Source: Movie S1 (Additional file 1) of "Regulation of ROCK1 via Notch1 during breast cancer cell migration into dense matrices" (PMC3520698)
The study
The authors prepare collagen gels in vitro at low density (about 1 mg/cm3) and high density (about 20 mg/cm3, chosen to resemble the collagen content of dense human breast tissue). They seed MTLn3 rat mammary adenocarcinoma cells on top and study how matrix density relates to cell shape, migration and gene expression, including with inhibitors of contractility and matrix-degrading enzymes.

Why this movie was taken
It is part of the basic description of how single cells move in the high-density matrix; no drug treatment is mentioned for it. It is a single-panel, label-free, greyscale differential interference contrast (DIC) recording, so there are no fluorescent markers; bright and dark shading reflects optical gradients. The fibrous strands are type I collagen fibrils and the large body is one MTLn3 cell. There are 164 frames at 15 s per frame (about 41 min if every frame was kept); no clock is printed. Scale bar 10 µm.

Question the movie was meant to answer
How does a single tumour cell move in a dense collagen matrix, and how do its shape, its different parts and the surrounding fibrils behave over time?

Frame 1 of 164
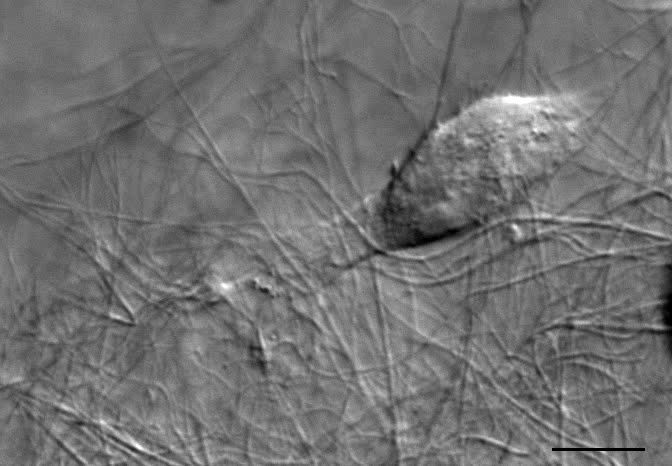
A single MTLn3 carcinoma cell sits among type I collagen fibrils, which serve both as the substrate it grips and as a physical barrier. In other mesenchymal-type cells, actin polymerisation pushes a protrusion forward, integrins couple it to collagen, and myosin II contraction pulls on the fibrils and brings the bulky, nucleus-containing body along. Rounded cells can instead squeeze or bleb through pores with weaker adhesion. In dense collagen, small pores and many anchorage points could favour either strategy, and proteases may or may not be needed to clear a way. The movie can show how front, body and rear coordinate, and whether fibrils bend, recoil or disappear.

At the start the cell is already elongated, with a thick, granular body roughly 28 by 12 µm and no obvious blebs. Its narrower end meets crossing fibrils, and a thin process seems to continue beyond it, though a fibril lying against the cell could look the same. Faint granular material farther along that axis may belong to a flat protrusion. Fibrils curve along one flank and a straight one crosses the other, suggesting close contact and possibly tension. One frame cannot establish pulling, the direction of travel, or which end is the front.

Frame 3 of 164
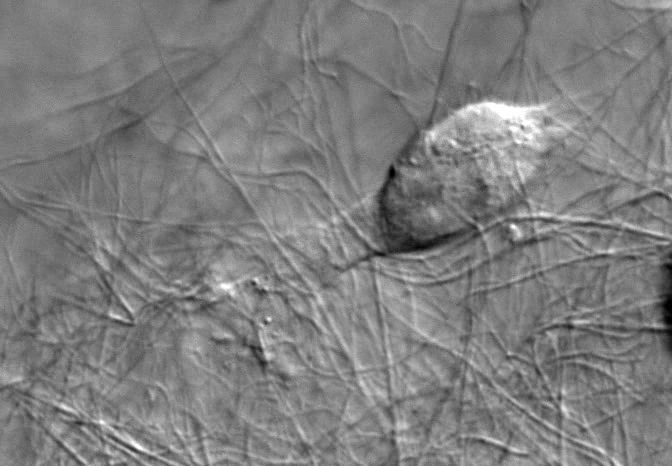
The cell is drawing in its broad end, the one farther from the fibril crossing, which makes that end the likely rear. Over about 30 s the broad end moves roughly 4 µm toward the crossing, while the opposite end stays put against it. The body therefore shortens and rounds instead of moving as a whole. Such fast shortening probably reflects actomyosin contraction combined with loss of rear adhesion. A tapered tip remains at the broad end, perhaps where some attachments still hold.

The collagen that the broad end covered is now visible and apparently intact, and the thick curved fibrils along the flank barely shift. The retraction thus shows no obvious recoil or clearance of matrix here, though small displacements could be missed. Granules in the faint material beyond the crossing change position, modest support for a living protrusion there. The crossing may be holding back the bulky body, but whether the body will pass it is not yet shown.

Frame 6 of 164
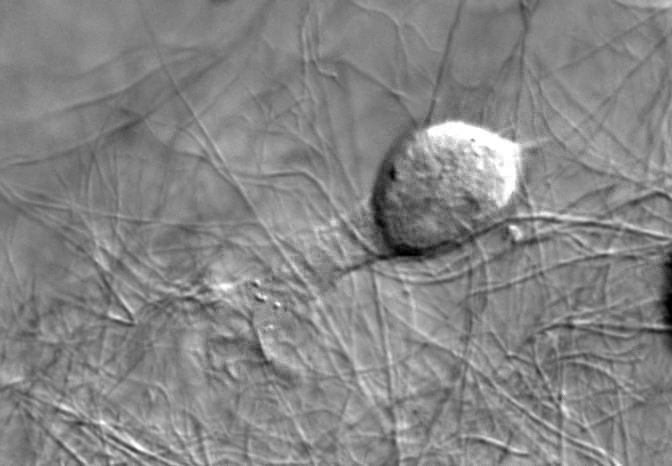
The cell finishes drawing in its rear and becomes almost spherical. The attachments that kept the rear tapered apparently give way: over 45 s the taper shrinks to a few thin strands, probably retraction fibres still anchored to collagen, and the rear edge turns smooth and steep. The body is now roughly 16 µm across, with stronger shading at its margins that fits a thicker, rounder cell. Cortical actomyosin tension acting on a weakly held rear would explain this. Rounding for division is possible, but the speed and one-sidedness favour rear release.

The edge at the fibril crossing bulges forward by only about 1 µm, so the shortened rear has not yet become net advance of the body. No blebs appear. Ahead, granules and faint outlines keep rearranging, strengthening the case for a thin, active protrusion beyond the crossing, though its continuity with the body is still hard to trace. The thick curved fibrils along one flank stay in place, but the straight fibril crossing the other flank is carried about 0.7 µm toward the front. The shrinking body therefore seems to hold and pull some of its collagen.

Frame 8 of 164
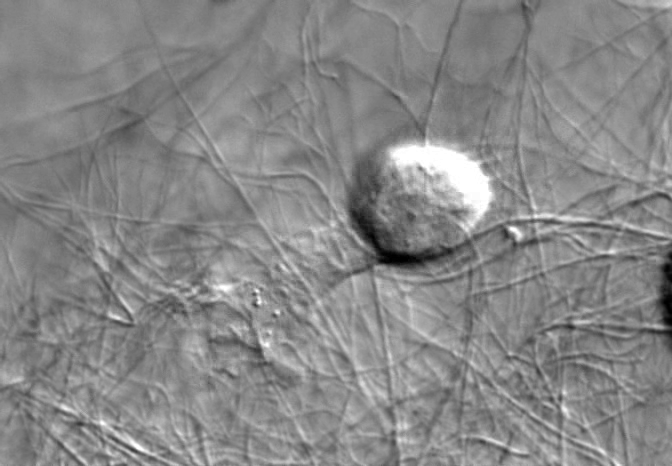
The cell body now moves as a unit: front and rear both shift about 2.5–3 µm toward the protrusion, most of it in the last 15 s. This turns the earlier rear shortening into real advance. The strands behind the rear largely disappear just before or during this step, so a plausible sequence is that the last rear tethers let go and tension toward the front-anchored protrusion pulls the body forward. Pressure from the contracting cortex could contribute, but no blebs appear.

The leading side of the body comes up against an oblique fibril and looks flattened along it, while the thin process ahead stays attached and bends slightly. That fits a front still anchored to collagen. The crossing therefore did not stop the body completely, though the body has not passed it. The collagen responds in two directions: the straight fibril touching the upper flank is dragged another 0.6 µm or so forward with the body, while fibrils freed behind the rear begin to spring back by about 0.4 µm. Both fit a cell that had been pulling on its matrix. The fibrils themselves persist, so this step shows no obvious collagen clearance.

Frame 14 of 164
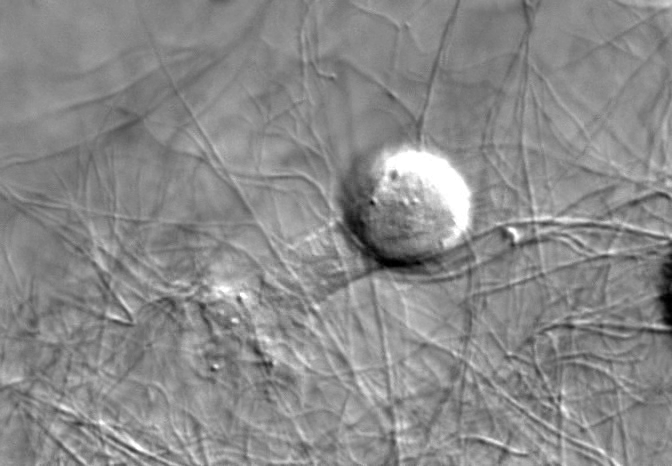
The cell slows after its forward step but keeps being drawn toward its anchored front. The rear edge advances about 2 µm over 90 s, mostly in the first 45 s, while the leading side of the body gains only about 1 µm, so the body becomes rounder and more compact. Granules on the upper body later drift forward nearly 2 µm while the outline barely moves, suggesting cytoplasmic or cortical flow, or slight rolling of the body.

The connection to the front is now clearer: what I called a thin process looks like the margin of a flat sheet about 6 µm wide. Its lower margin straightens as it becomes distinct, which fits tension between body and front, though a small focus change could also sharpen it. Granules within the protrusion shift away from the body, probably vesicle transport or cytoplasmic flow. Fibrils left behind the rear recoil a further 0.5 µm away from the cell, while the straight fibril still touching the body moves about 0.4 µm forward and then stops. The released collagen thus relaxes elastically while the collagen still attached stays bent by the cell.

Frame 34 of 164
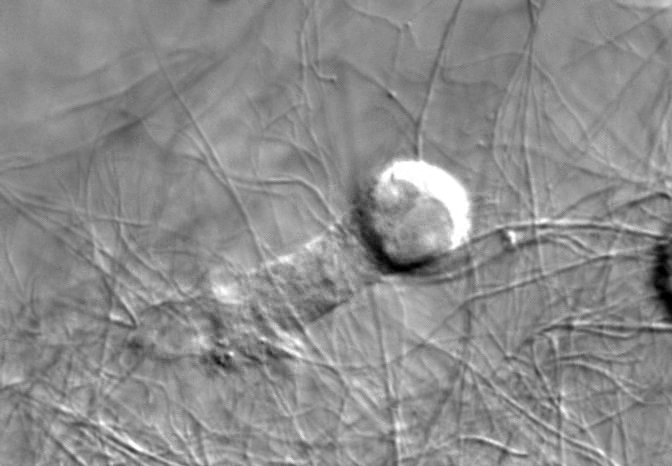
The cell now puts its effort into its front: over these 5 min it feeds cytoplasm from the rounded body into the protrusion while the body itself hardly travels. The sheet between them broadens from about 6 to 7–7.5 µm and turns thicker and granular. The body shrinks from roughly 13–14 to 12–12.5 µm across, its rear edge nearly still and its leading side receding by about 1 µm or less. Contraction of the body cortex probably drives this transfer, though flattening of the body could account for part of its shrinkage.

Ahead, a flat lobe spreads several micrometres up to a kinked fibril, mostly in the second half of the interval, and granules gather along the protrusion's lower side. A smooth, rounded region emerges in the body, probably the nucleus, left behind as granular cytoplasm moves forward. Late on, the sheet's lower margin steps inward near the body, fitting a narrower neck behind a filled front. Most surrounding fibrils keep their positions, and the sheet spreads across them without visible clearance.

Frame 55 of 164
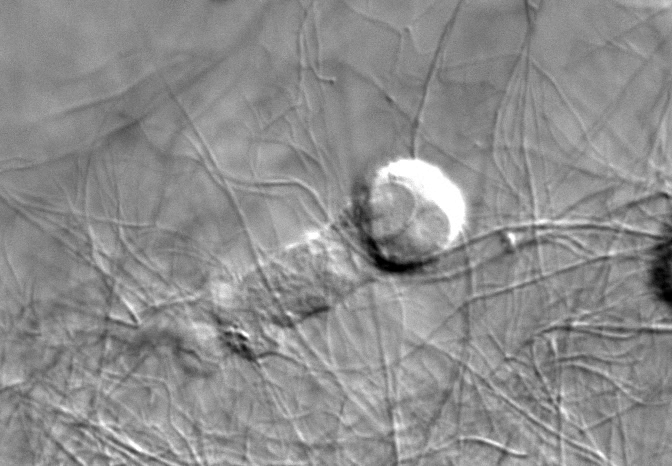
The cell stays anchored but changes how it uses its front: the far lobe withdraws while the sheet nearer the body consolidates. The flat lobe loses its outline and exposes more of the fibril beside it. The granules at its base cluster and move about 3 µm toward the body, mostly in the last minute or so. Local loss of adhesion plus actomyosin contraction probably explains this, though part of the lobe's fading could be a focus change. A thin curved strand at the cluster may be a tether or a bent fibril.

The sheet keeps a nearly straight lower margin back to the body, so the earlier inward step was transient and not a lasting neck. The body advances by well under 1 µm. Inside it, two smooth rounded compartments meet at a sharp boundary, so my single "nucleus" was too simple: they could be nuclear lobes, two nuclei, or a nucleus beside a vacuole. Most surrounding fibrils hold their positions, including at the crossing where the body remains.

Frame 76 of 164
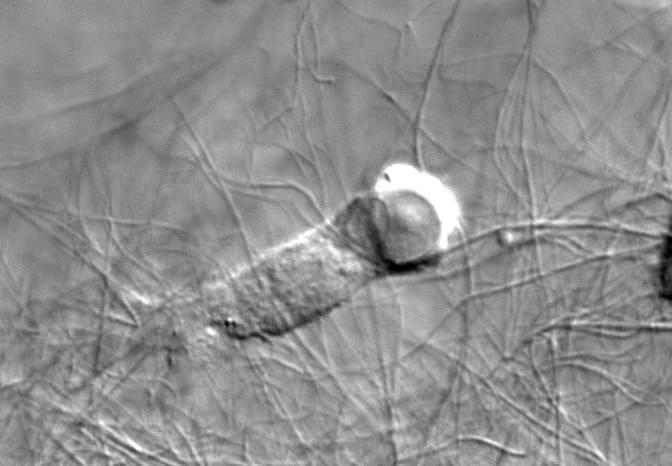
The cell begins moving its bulkiest contents toward the fibril crossing. Of the two smooth compartments, the leading one shifts about 3 µm toward the neck between body and sheet, over about 2.5 min in the middle of the interval, then slows. A rounded bulge swells ahead of it in under a minute. The other compartment stays in the rounded rear, so a sharp waist now separates them. The rear edge advances less than 1 µm, making this an internal transfer more than whole-cell advance.

If these are lobes of one nucleus, it is probably being squeezed through in an hourglass shape, pushed by rear cortical contraction, pulled from the front, or both. Two nuclei, or a nucleus beside a vacuole, remain possible without a DNA marker.

The sheet fills with granular cytoplasm and its lower margin extends out to the granule cluster, building a stout front, while the flat lobe beyond fades further. The rear margin turns uneven, with a small bump but no clear bleb expansion. The fibril at the neck persists but is drawn about 0.6 µm forward, so the compartment deforms against collagen that yields slightly, without visible clearance.

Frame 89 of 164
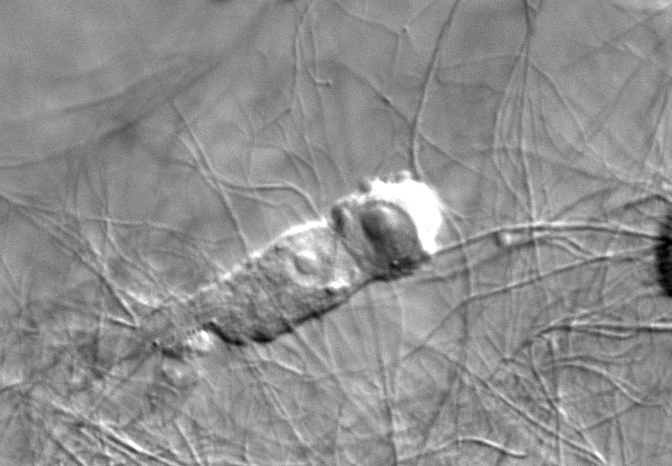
The cell now passes its contents through the fibril crossing while the rear follows. The rear edge advances steadily, about 2 µm in just over 3 min, and the rounded rear shrinks, fitting cortical contraction and pull from an anchored front.

Just past the neck, a smooth area with a round, ringed body emerges about halfway through. The ring moves some 3 µm deeper into the sheet, whose upper margin bulges around it. This is probably a nucleolus inside the part of the nucleus that has got through, although a vacuole is possible. The smooth compartment left in the rear also becomes smaller; it may be the trailing nuclear lobe, but no continuity is visible.

Small knobs form on the rear's upper margin late on. They could be small blebs under pressure or folds of surplus membrane as the rear empties. The front thickens and extends several micrometres around the granule cluster, so it is advancing again. The fibril at the neck is drawn about 0.5 µm farther in the cell's direction, as if gripped or pushed by it, but neighbouring fibrils persist, favouring squeezing over visible matrix clearance.

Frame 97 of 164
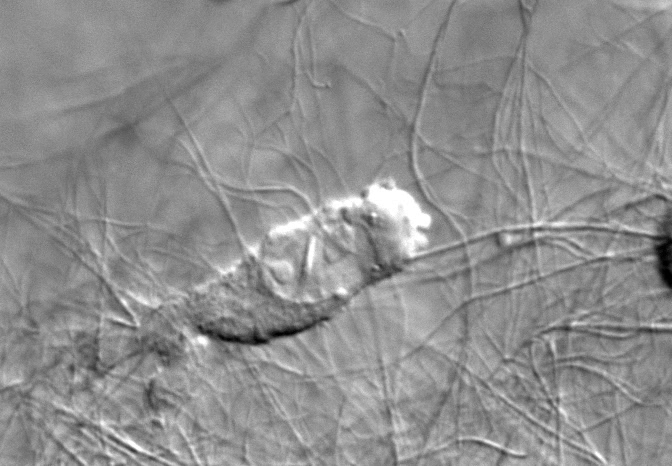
The cell appears to bring most of the rest of its nucleus through the fibril crossing, the step likely to limit passage of such a bulky body. The ringed body, probably a nucleolus, moves steadily about 3 µm farther into the front, and the smooth area around it enlarges and bulges the upper margin. Meanwhile the rear compartment shrinks, and in the last 30–45 s the sharp boundary between the two largely disappears. This favours one hourglass-shaped nucleus over two nuclei, without proving it.

A straight ridge appears early across the smooth area, sharpens, and moves forward about 2 µm, nearly in step with the presumed nucleolus. It is therefore probably a fold in the nuclear envelope caused by compression, more than a stationary fibril lying over the cell.

The rear follows by about 2 µm, and its smooth cap breaks into several knobs. These could be small blebs or membrane wrinkling as the rear loses volume, consistent with contraction behind the nucleus. The straight fibril that lay along the upper flank is uncovered behind the rear, intact but bowed; the part nearest the cell is pulled about 1 µm forward. The rear therefore still grips and loads collagen while the nucleus squeezes past.

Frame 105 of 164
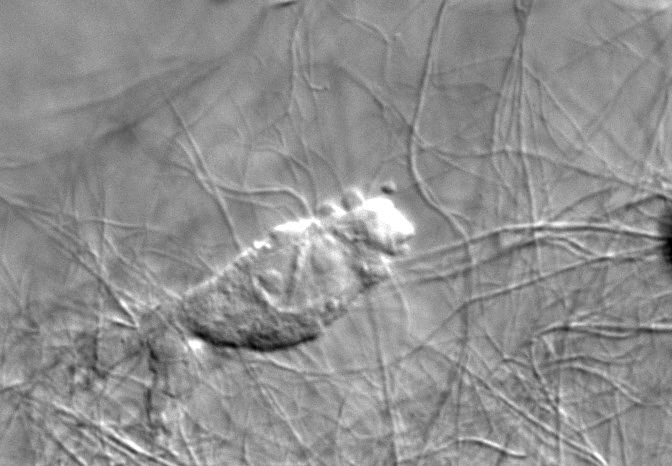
The cell now clears its rear in patches while the presumed nucleus, mostly through the neck, settles as one compartment. The lower part of the rear pulls away from the fibrils first, leaving the upper part as a small rounded knob. That knob then follows, so the rear advances about 2 µm overall. Uneven adhesion release under continued contraction probably explains this. The collagen supports it: the bowed fibril behind the cell is pulled another 0.4 µm or so forward, then reverses in the last 30 s and starts to spring back as the rear lets go.

In the last 30 s two smooth, round blebs swell from the upper rear margin. This strengthens the bleb reading of the earlier knobs and suggests pressure behind the nucleus. A small round body stays put as the rear withdraws, perhaps a membrane remnant on a tether.

The presumed nucleus advances only about 1 µm and now looks like a single oval, again favouring one nucleus. Its ridge dims, as a relaxing fold would, though focus could contribute. The front thickens, and a thin dark strand lengthens beside the granule cluster, possibly a new process or a tether.

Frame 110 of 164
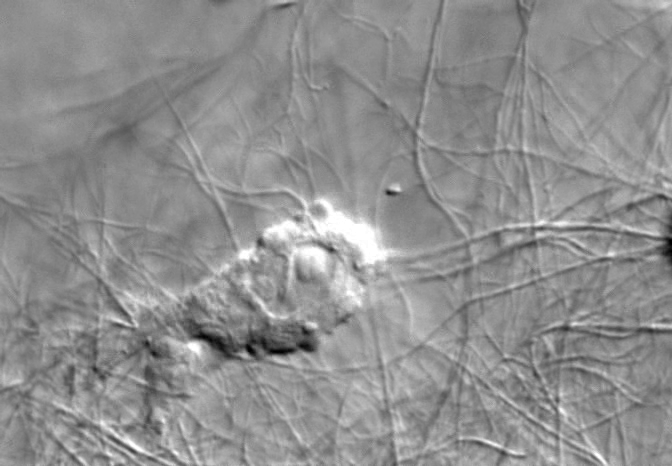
The cell pulls in most of what was left of its rear, leaving a thick, knobby cap behind the presumed nucleus. The rear edge advances roughly 3–4 µm in 75 s, while the nucleus moves by about 1 µm, so this is compaction from behind. The bowed fibril behind the cell springs about 0.6 µm back in the opposite direction, fitting loss of rear grip. The two round blebs disappear within about 30 s, and other small knobs replace them along the rear and upper margins, fitting a contracting cortex with surplus membrane. The small round body stays behind, more clearly separated from the cell.

A curved groove sharpens between nucleus and rear, in line with the fibril at the crossing, then becomes less distinct as the cap closes in. The fibril probably indents the cell, though a fold is possible; in other cells in 3D collagen gels, single fibres can indent the nucleus and let it slide past (PMC9376816). Beside the persistent nuclear ridge, a second round body becomes prominent, perhaps another nucleolus or a nuclear bulge.

The front's lower margin turns clumpy and notched without clear advance. Collagen uncovered behind the rear remains intact.

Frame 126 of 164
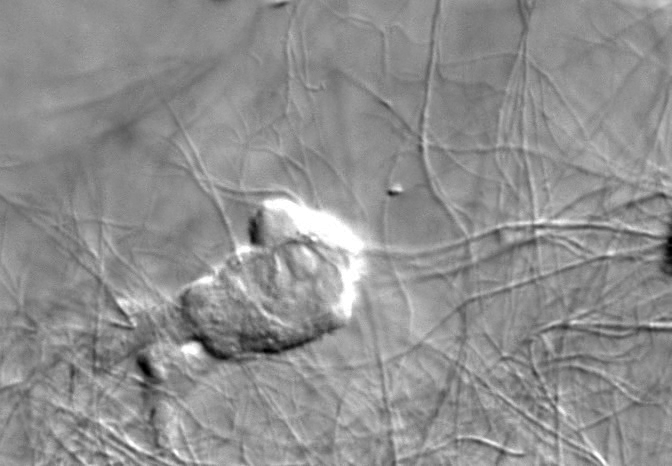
The cell's rear blebs vigorously while its body packs into a compact form around the presumed nucleus. A large rounded bulge swells at the back within 45 s, another appears on the upper flank about 30 s later, and both shrink back. A new one then grows over the last minute or so into a smooth lobe several micrometres wide. This cycling fits cortical contraction forcing cytoplasm through weak spots, followed by cortex reassembly. The later lobe points partly forward, but the body's leading margin hardly moves, so blebbing has not become propulsion here.

The rear edge advances only about 2 µm over 4 min, most of it in the first 30–60 s. The nucleus keeps a clear oval outline but gains ridges beside the round body, probably envelope folds, suggesting it is still compressed. The body's front edge becomes steeper, while the side branch ahead bulges at its base, possibly from local contraction. Collagen persists, and the fibril released behind the rear keeps drifting back, about 0.7–0.8 µm farther away from the cell. That slow relaxation fits elastic or viscous recovery after traction is lost.

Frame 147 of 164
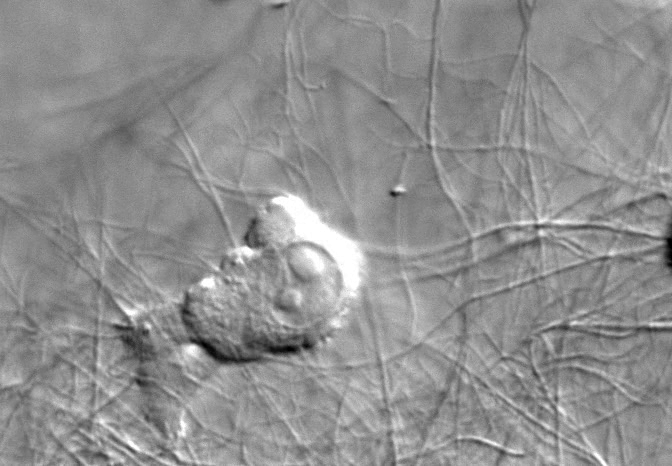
The cell's nucleus relaxes after its squeeze through the crossing, while the body pauses and the front spreads. The nuclear ridges fade over the first two to three minutes, leaving a smoother, rounder outline around two distinct round bodies. This fits envelope folds opening as compression eases, and makes the second body more likely a nucleolus than a nuclear bulge. A smooth oval is visible against the nucleus partway through and then fades, so a lobe or vacuole may lie beside it, and focus changes contribute to the clarity.

The rear and leading body edges move by only about 1 µm, yet the cortex still contracts: the large upper lobe shrinks, swells and shrinks again, and another rounded bleb grows at the same flank in the last minute. Blebbing therefore still adds little net travel.

Ahead, the thick base of the side branch flattens into a broad, thin sheet, probably through renewed adhesion and actin-driven spreading. The fibril behind the cell moves about 1 µm farther away, consistent with collagen still relaxing after its load was released. The small round body left there does not move with it, so it is not simply carried on that fibril. The fibrils otherwise persist.

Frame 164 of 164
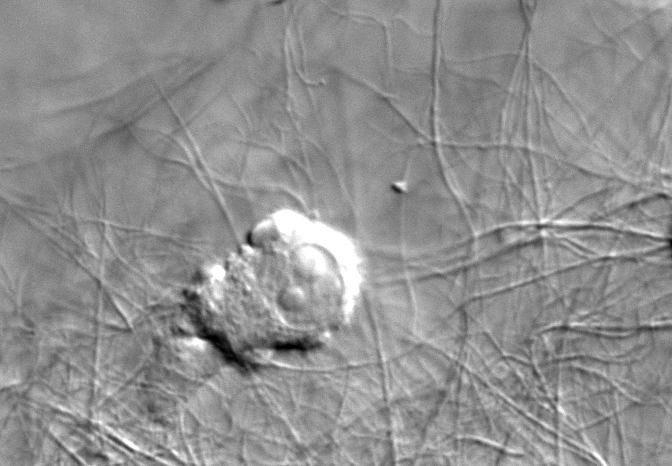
The cell ends the movie reorganising its front without travelling further. The granular tip of the side sheet, held near a fibril junction, draws back 4–5 µm toward the body, mostly over about 2 min in the middle of this 4-min interval, leaving the fibril in view. The recent spreading was therefore partly temporary, probably because local adhesions failed under contraction. Meanwhile the body's smooth leading edge turns knobby and merges into the remaining sheet.

The lower flank lifts off a curved fibril but stays drawn to a point there, suggesting a surviving attachment. The large upper bleb retracts within about 45–90 s and smaller ones follow, yet the rear hardly moves. The two presumed nucleoli persist, but a smooth oval beside the nucleus becomes clear again, best seen midway. It could be a lobe or vacuole, so a simple, fully rounded nucleus is less certain.

The fibril behind the cell recoils another 0.7 µm or so, although the rear is now well away from it. Overall, this cell advances in steps: anchored front, nuclear squeezing, rear retraction, then blebbing pause. Collagen persists throughout but is pulled forward and springs back, though subtle proteolysis cannot be excluded.

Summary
The MTLn3 cell moves in steps, probably by linking an anchored front to a contractile rear. From 0 to 1.75 min it retracts its broad rear, rounds up and steps forward toward a flat protrusion beyond a fibril crossing, dragging one flank fibril forward while fibrils freed behind it recoil. From about 3 to 8 min it feeds cytoplasm into this front while the body stalls. By about 14 min the far lobe withdraws while the nearer sheet holds. At about 15–18 min the leading smooth compartment shifts toward the neck, and by 24 min most of the presumed nucleus has passed as an hourglass. The rear follows in patches until about 27 min, leaving a thick, knobby cap, and the fibril it had bowed forward springs back from about 25.5 min onward. Blebs then swell and shrink with little body travel, nuclear ridges fade by 34 min, and the front sheet partly retracts by 41 min. The rear edge ends roughly 28 µm from its start, nearly half of that from the first 3 min. Actomyosin contraction, integrin adhesion and nuclear resistance are inferred, because no molecules are labelled.

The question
This movie answers the question partly. This cell advances discontinuously, and its parts move at different times: the rear shortens first (frames 1–14), the front fills (frames 14–34), the presumed nucleus squeezes through (frames 61–97), the rear follows (to frame 110), and blebbing accompanies a pause (frames 126–164). Shape alternates between elongated, rounded, hourglass and compact. Most fibrils persist, including those uncovered behind the cell, but those touching it are clearly loaded. The straight flank fibril is pulled forward, by nearly 2 µm in the first 3 min and again as the nucleus passes, then recoils about 3 µm from frame 103 to the end; the crossing fibril is drawn gradually by 2–3 µm up to frame 110. More distant collagen moves by roughly 0.5 µm or less. The cell therefore squeezes past while gripping and bending nearby collagen, but subtle proteolysis and the size of the forces remain unmeasured. One cell without a low-density comparison cannot show what is typical or due to density.

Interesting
1. The presumed nucleus deforms at the crossing, gains ridges and later smooths (frames 76–147). In other cells, nuclei slide past single collagen fibres by indenting around them (PMC9376816), and nuclei leaving narrow pores can speed up as they recoil (PMC6627020). Here the presumed nucleolus slows after passage, so such a speed-up is not seen. Confidence is moderate: two nucleoli fit, but the final smooth oval could be a lobe or vacuole. Imaging DNA and lamin in cells with altered lamin A levels would test this.

2. Blebs increase around rear compaction and persist without propulsion (frames 105–164), starting as the fibril behind the cell begins to recoil. Contraction may pressurise a body with surplus membrane, or loss of rear adhesion may free its cortex, so blebbing could be a by-product of passage. Blebbing is fairly certain, its cause less so. Myosin and membrane reporters, plus acute myosin inhibition, would separate pressure from adhesion loss.

3. A small round body stays behind the withdrawing rear, apparently on or near a thin strand, and shifts by less than 1 µm by the end (frames 105–164) while the thicker fibril beside it recoils about 3 µm. It could be a shed membrane remnant, possibly migrasome-like, or debris. Confidence is low; membrane and tetraspanin labels with electron microscopy would identify it.

